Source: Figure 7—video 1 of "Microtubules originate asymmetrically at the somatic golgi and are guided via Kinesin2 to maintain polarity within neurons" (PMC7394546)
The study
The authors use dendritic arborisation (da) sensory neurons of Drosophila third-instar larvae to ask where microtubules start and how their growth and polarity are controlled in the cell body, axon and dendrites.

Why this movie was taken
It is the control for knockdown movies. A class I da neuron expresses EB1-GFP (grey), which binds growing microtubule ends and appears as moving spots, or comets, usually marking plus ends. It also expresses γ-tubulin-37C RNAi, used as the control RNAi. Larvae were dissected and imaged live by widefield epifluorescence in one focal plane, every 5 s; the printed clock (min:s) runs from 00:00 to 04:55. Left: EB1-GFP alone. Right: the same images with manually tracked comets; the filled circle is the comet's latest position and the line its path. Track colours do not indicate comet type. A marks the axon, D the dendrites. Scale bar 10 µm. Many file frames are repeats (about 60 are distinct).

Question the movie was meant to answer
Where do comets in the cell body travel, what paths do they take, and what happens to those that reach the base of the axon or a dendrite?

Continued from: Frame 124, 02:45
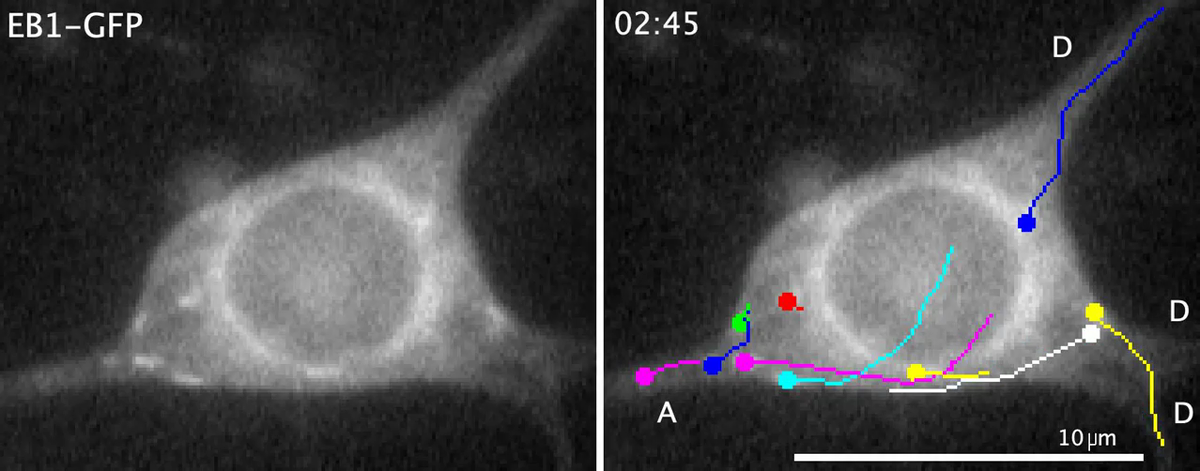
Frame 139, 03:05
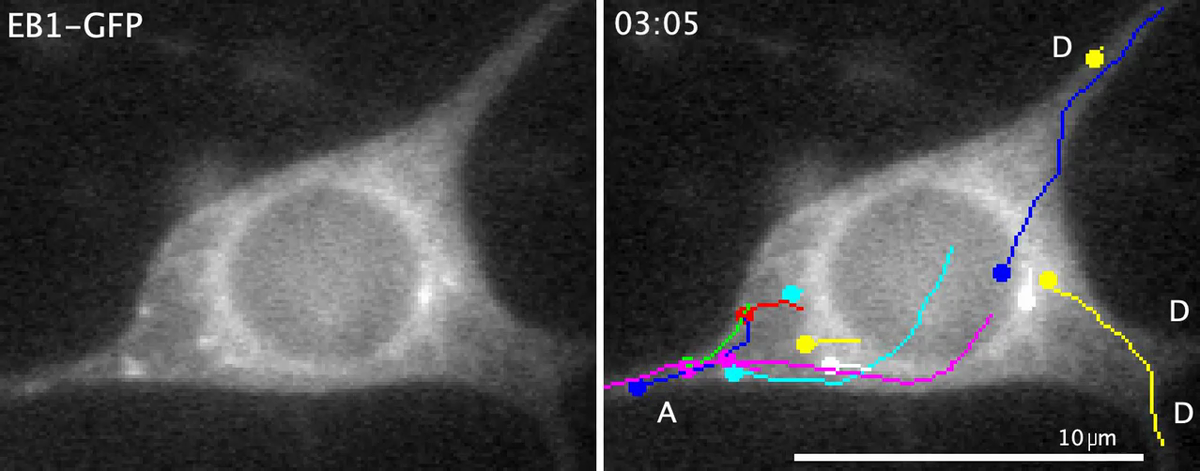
The cell body's clearest attempt to grow into a dendrite fails, while its axon admits a cortical microtubule. The dendrite-directed plus end passes the incoming one and reaches the middle dendrite base, apparently on the path that one had just travelled, but is lost by 02:55. The incoming plus end grows another 1.6 µm into the soma. Because the test survived the passing itself, collision between tips is an unlikely cause; catastrophe along the opposing array, or focus loss, fits better.

At the axon, one comet leaves the field outward and the membrane-guided one follows for 2.2 µm at 0.1 µm/s. The lower-cortex stream now delivers too: a plus end first marked over the nuclear area at 01:10 passes the mouth and gains about 1.6 µm in 20 s, the first followed this far across the soma. The second membrane comet enters beside it, and a new cortical comet nears the mouth behind them. Another, from beside the nucleus, reaches the point where both membrane comets were first marked and begins to turn downward. That point may therefore be a junction onto a shared track, weakening the earlier local-nucleation reading.

New comets near the lower nuclear edge also run axonward. On the dendrite side, two follow the nuclear edge, one of them from the upper dendrite.

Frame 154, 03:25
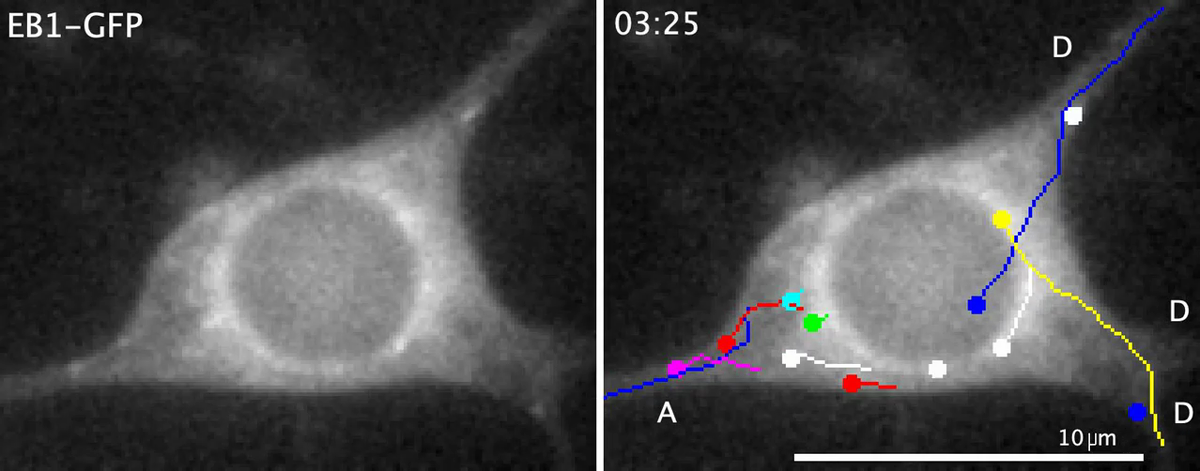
The neuron completes another axon entry, and the membrane route looks like a shared track. The earlier membrane-guided plus end leaves the field along the axon by 03:15. The comet from beside the nucleus turns down the same edge, supporting the junction reading, but covers only 1 µm in 20 s, half the usual speed. The cortical comet behind the stream moves about 1.5 µm into the axon mouth. Three others end around there: the second membrane comet by 03:10, the plus end that had crossed the soma since 01:10 by 03:15, about 1 µm inside the axon, and another cortical one by 03:20. Reaching the preferred exit thus does not ensure continued growth.

Along the lower cortex, a new comet runs axonward at about 0.12 µm/s, so the stream is still being replenished.

Around the dendrite-side nuclear edge, one plus end descends 1.6 µm while the one from the lower dendrite climbs 2.2 µm, so tracks there probably have mixed polarity. The climber now heads toward the upper dendrite's side, though not into its base. No comet is challenging a dendrite entrance; a new one in the upper dendrite edges somaward.

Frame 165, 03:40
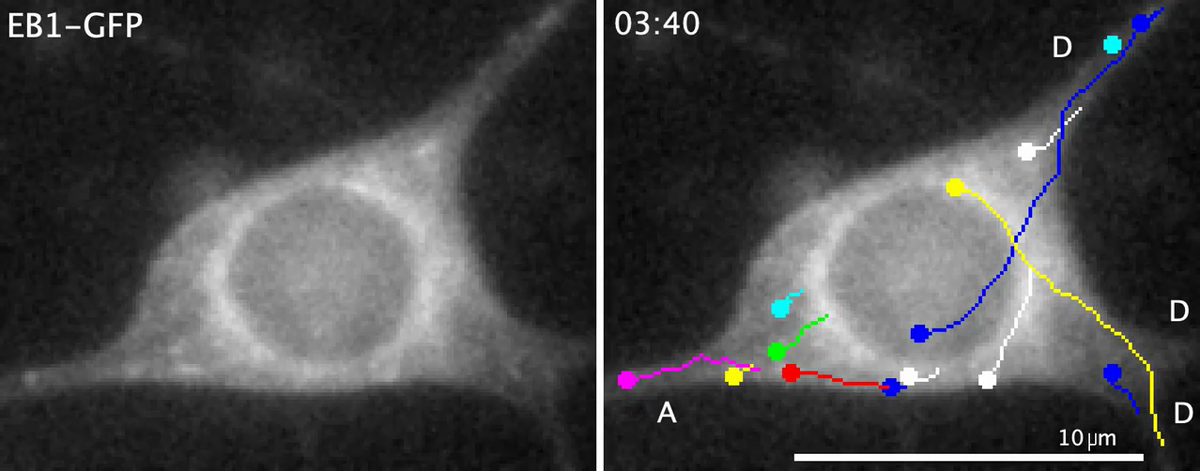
The neuron's dendrite-derived growth now bends around or across the nucleus instead of challenging another dendrite. The plus end that had climbed toward the upper dendrite's side follows the nuclear edge for another 1.6 µm, past that dendrite's base, so it never became an entry test. Another, which came down the upper dendrite, crosses the nuclear area and curves axonward for 1.9 µm. Guidance by the envelope or microtubules around it would explain the first path.

Supply continues: one plus end crosses from the upper dendrite into the soma (1.7 µm), another grows 1.3 µm to the lower dendrite's base, and two new upper-dendrite comets edge inward.

At the axon, one microtubule extends 1.5 µm outward at 0.1 µm/s. The slow comet on the membrane route and a cortical one are lost by 03:30, short of the axon. The lower-cortex stream nevertheless continues, with one comet covering 1.8 µm and a new one appearing on its track. Dendrite bases remain untested.

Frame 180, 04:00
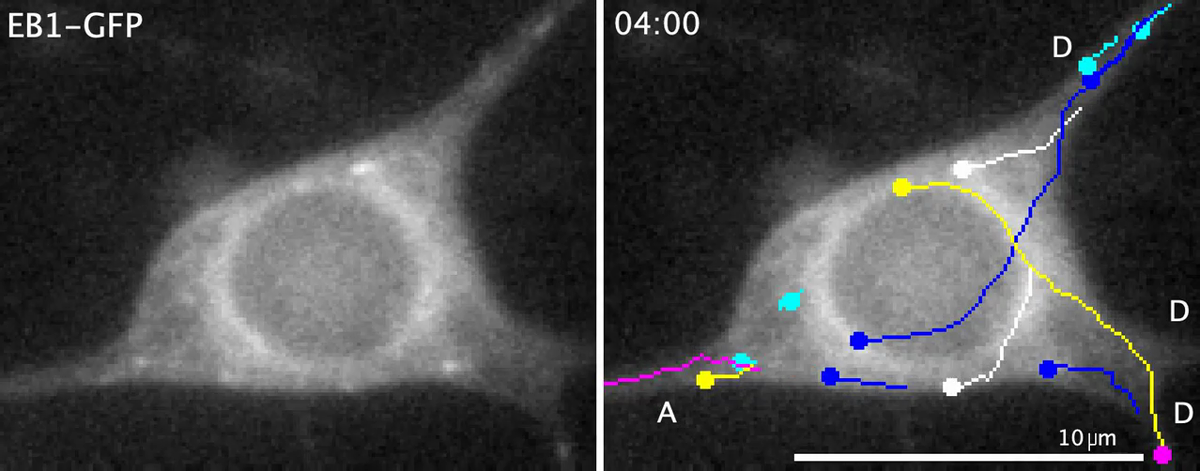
The neuron's dendrite-derived microtubules now grow through the soma toward the axon side. That direction would suit the axon's plus-end-out array if they reached it, but none has yet been followed that far. The plus end from the lower dendrite rounds the top of the nucleus (1.5 µm in 20 s), and one from the upper dendrite crosses the nuclear area (1.7 µm). A bright newer arrival covers 1.9 µm between nucleus and upper cortex. A fourth comet, first marked at the nuclear edge and so of unknown origin, bends axonward on meeting the lower cortex. Membrane, envelope and existing microtubules probably all guide them.

Supply holds: a bright plus end passes the lower dendrite's base by 1.9 µm, and three upper-dendrite comets advance inward, the fastest at 0.11 µm/s. No soma comet enters a dendrite, but none is clearly challenging one.

At the axon, one plus end leaves the field outward by 03:50 and another creeps on at 0.04 µm/s. The leading cortical comet nears the mouth but is lost by 04:00, while its follower advances 1.8 µm.

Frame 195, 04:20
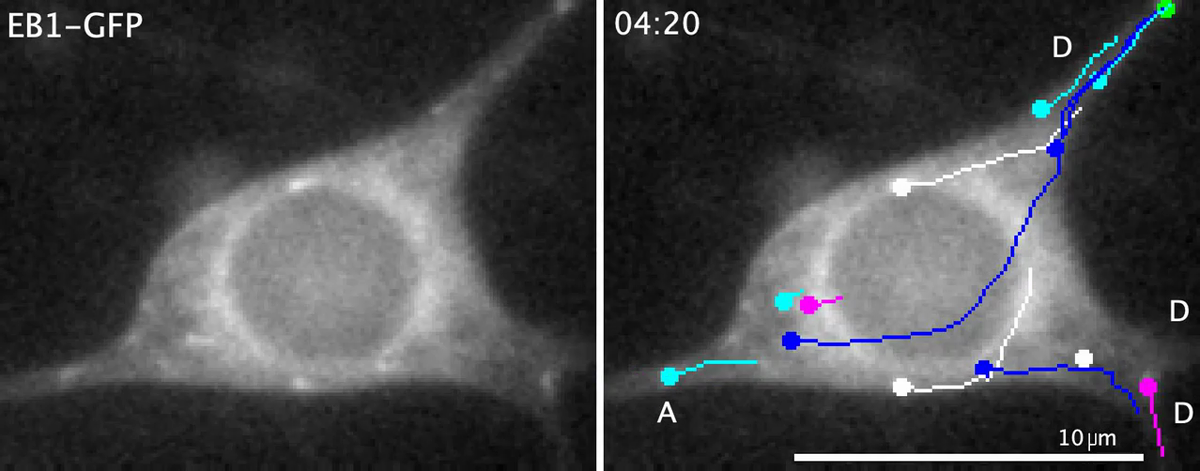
The neuron's dendrite-derived growth keeps crossing the soma axonward, but no plus end has yet been followed from a dendrite into the axon. The plus end that had rounded the top of the nucleus is lost by 04:15. Another from the upper dendrite then grows 1.8 µm to where that one was at 04:00, so a shared track beside the envelope probably guides both. A third leaves the nuclear area on the axon side at 0.1 µm/s; it has been followed from the upper dendrite since 01:15, the longest run so far. A new comet heads the same way.

Supply holds: three upper-dendrite plus ends advance about 1.8–2.2 µm inward, another climbs 2 µm to the lower dendrite's base, and one already inside nears the lower cortex.

At the axon, one microtubule grows 2.1 µm outward. Its neighbour and a cortical comet are lost by 04:15, though another follows along the cortex. No soma comet visibly challenges a dendrite; a new one near the lower bases shows no direction yet.

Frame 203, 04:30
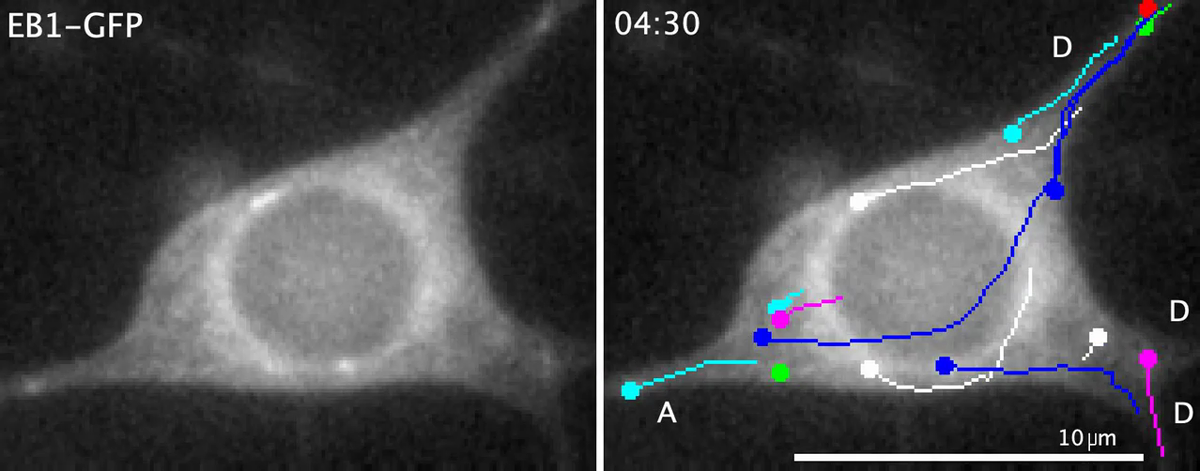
The cell body now makes a new attempt on a dendrite, while a dendrite-derived microtubule approaches the axon. The plus end first marked near the lower bases at 04:20 heads toward the middle dendrite, but slows from about 0.5 to 0.2 µm per 5 s and has not entered. Earlier comets slowed and then recovered, so this does not yet signal catastrophe.

The microtubule from the upper dendrite has crossed beside or over the nucleus and gains 0.8 µm, ending about 1.6 µm short of the axon mouth. Followed over roughly 17 µm since 01:15, it is the best candidate yet for dendrite-to-axon continuity. Another nearby bends down toward the same exit, and one already in the axon grows 1.2 µm outward.

Dendritic supply holds, though one upper-dendrite comet is lost by 04:25. On the lower cortex, one axonward plus end swings up toward the nuclear edge, so the membrane does not hold every microtubule; existing tracks probably guide this turn. A new comet on the axon-side cortex has not moved.

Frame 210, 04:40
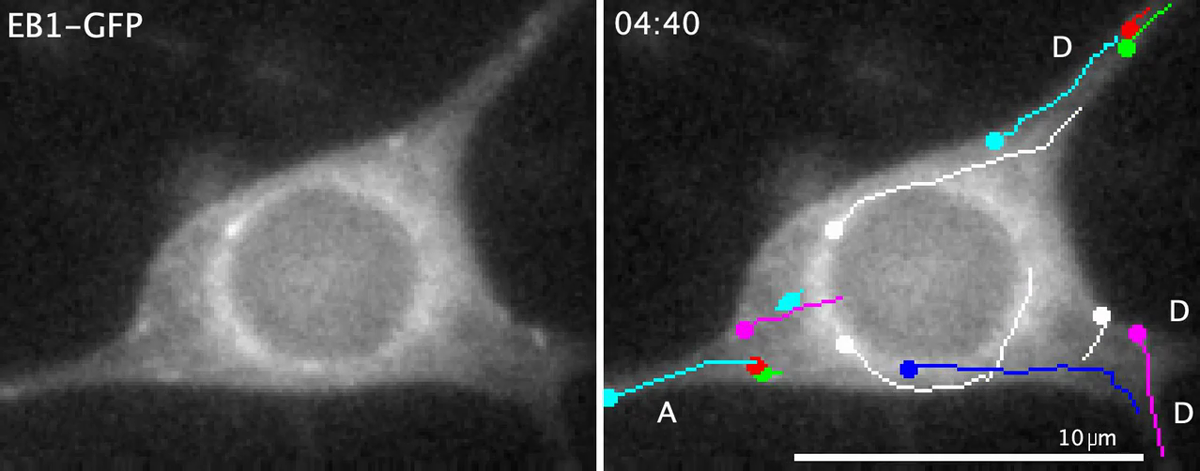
The neuron's best dendrite-to-axon candidate fails: the plus end from the upper dendrite is lost by 04:35, about 1.6 µm short of the axon mouth, so continuity remains unproven. A second plus end is lost that same moment just inside the upper dendrite's junction, so arrivals are again not protected.

At the middle dendrite, the soma's test grows about 0.5 µm to the edge, then only 0.2 µm, bending slightly back along the membrane rather than entering. This hints at turning away, but the shift is near tracking error. An incoming plus end closes to about 1.1 µm and survives.

On the axon-side nuclear edge, one plus end descends and another climbs, each by about 1 µm, probably guided by envelope-associated tracks of mixed polarity.

Axon supply continues: one microtubule reaches the field edge outward, the one bending toward the exit grows 1.1 µm to the axon-side membrane, and two cortical comets edge axonward. A tracked spot beside that microtubule's path shifts 0.4 µm backwards. It has stayed within about 0.8 µm since 02:55, so it is probably not a growing end.

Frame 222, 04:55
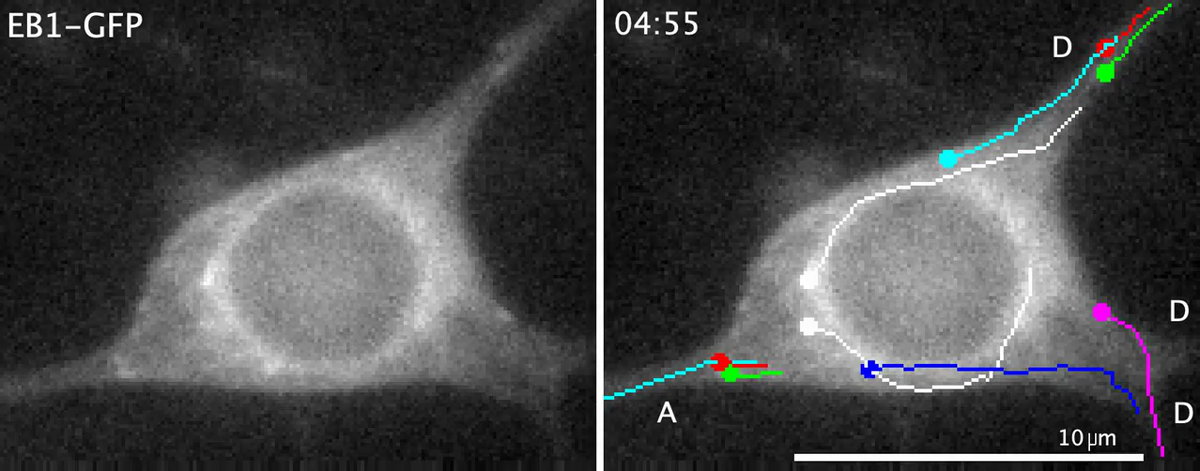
The soma's last attempt ends at the middle dendrite: the test plus end is lost by 04:45 at the dendrite's edge, before any turn develops, so the hint of turning I raised gains no support. The incoming plus end survives, growing 1.2 µm to almost that spot. Catastrophe among opposing microtubules fits, but another comet ends by 04:50 on the axon-side membrane, far from any dendrite.

The axon takes one more microtubule out of the field by 04:45, and two cortical comets grow about 1 µm to near its mouth. Upper-dendrite plus ends advance 0.9–1.4 µm inward, and one from the lower dendrite runs 1.1 µm axonward beneath the nucleus. On the axon-side nuclear edge, two plus ends close to 1.4 µm; the lower bends away from the envelope and slows, with no outcome yet.

Throughout, tracked soma growth repeatedly entered the axon but was never followed up a dendrite. Both the soma and the dendrites supplied new growth in the cell body, yet no dendritic arrival was followed into the axon. One cell in one plane cannot separate catastrophe from focus loss.

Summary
This neuron's soma is a junction between a plus-end-out axon and dendrites whose tracked microtubules mostly grow inward. EB1-GFP marks growing ends, usually advancing at 0.06–0.1 µm/s. Soma microtubules follow the nuclear edge and lower cortex, probably guided by membrane, envelope and existing microtubules, and many converge on the axon. Growth enters the axon from the start (00:10), leaves the field by 00:45, and enters again at 01:05–01:15. An axonward stream gathers on the lower cortex at 02:25; one member, first marked over the nuclear area at 01:10, passes the axon mouth at 02:55 after about 9 µm and is lost 1 µm inside by 03:15. Growth along the axon-side membrane enters the axon at 02:45, and plus ends leave the field by 03:00, 03:15, 03:50 and 04:45.

Dendrites meanwhile send plus ends into the soma, from about 00:35 to the end, although more tracked comets first appear within the soma itself. From 03:40 several dendritic arrivals round or cross the nucleus toward the axon side, but none was followed into the axon. Soma comets reaching or nearing dendrite bases are lost by 00:45, 01:05, 02:00, 02:05, 02:55 and 04:45. Losses also occur in open cytoplasm and at the axon mouth.

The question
The movie answers this partly. Paths are clear: comets curve along the nuclear edge and cortex, mostly axonward, although both directions occur (01:05, 02:25, 04:55). Axon entry is also clear: comets reach the mouth and continue outward (00:10–00:45, 02:45–03:15, 03:25–03:50), although some stop there. No tracked soma comet was followed up a dendrite. The two lower dendrites share one tapering base, so the exact border is arbitrary there, but the clearest tests ended before the two separate. Comets nearing the bases disappeared, most tellingly at 01:55–02:10, 02:45–03:05 and 04:30–04:55, while the incoming plus ends they met survived. Catastrophe among opposing microtubules fits, but focus loss, chance, a turn hidden beside an incoming tip, and losses elsewhere prevent proof of a gate. Turning away was not established. In this study's Kinesin-2 (Kap3) knockdown movie, tracked soma comets do run into both dendrites, so such entries can be recognised; one control cell still cannot measure the difference.

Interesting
First, dendritic plus ends travel far through the soma: one is followed for about 17 µm, from inside the upper dendrite at 01:15 to 1.6 µm short of the axon mouth at 04:30, and another runs about 10 µm to the axon-side nuclear edge by 04:55. Dendrites could supply part of the soma's axon-directed array. The growth is clear, but continuity into the axon is unproven; photoconverting tubulin in one dendrite and imaging in 3D would test it.

Second, separate comets reuse routes on the lower cortex (02:25) and axon-side membrane (03:05–03:25), suggesting stable bundles. Confidence is moderate; imaging labelled microtubules with EB1, or severing a route by laser, would test this.

Third, neighbouring comets diverge at two lower-cortex sites (01:40), the second of each pair marked 5–10 s after the first. Local nucleation could launch them, and a Golgi-labelled class I neuron from this study has stacks near its lower cortex, but so could chance starts or two ends of one microtubule. Confidence is low; imaging EB1 with γ-tubulin and Golgi markers in one cell, and watching regrowth after cooling, would help.

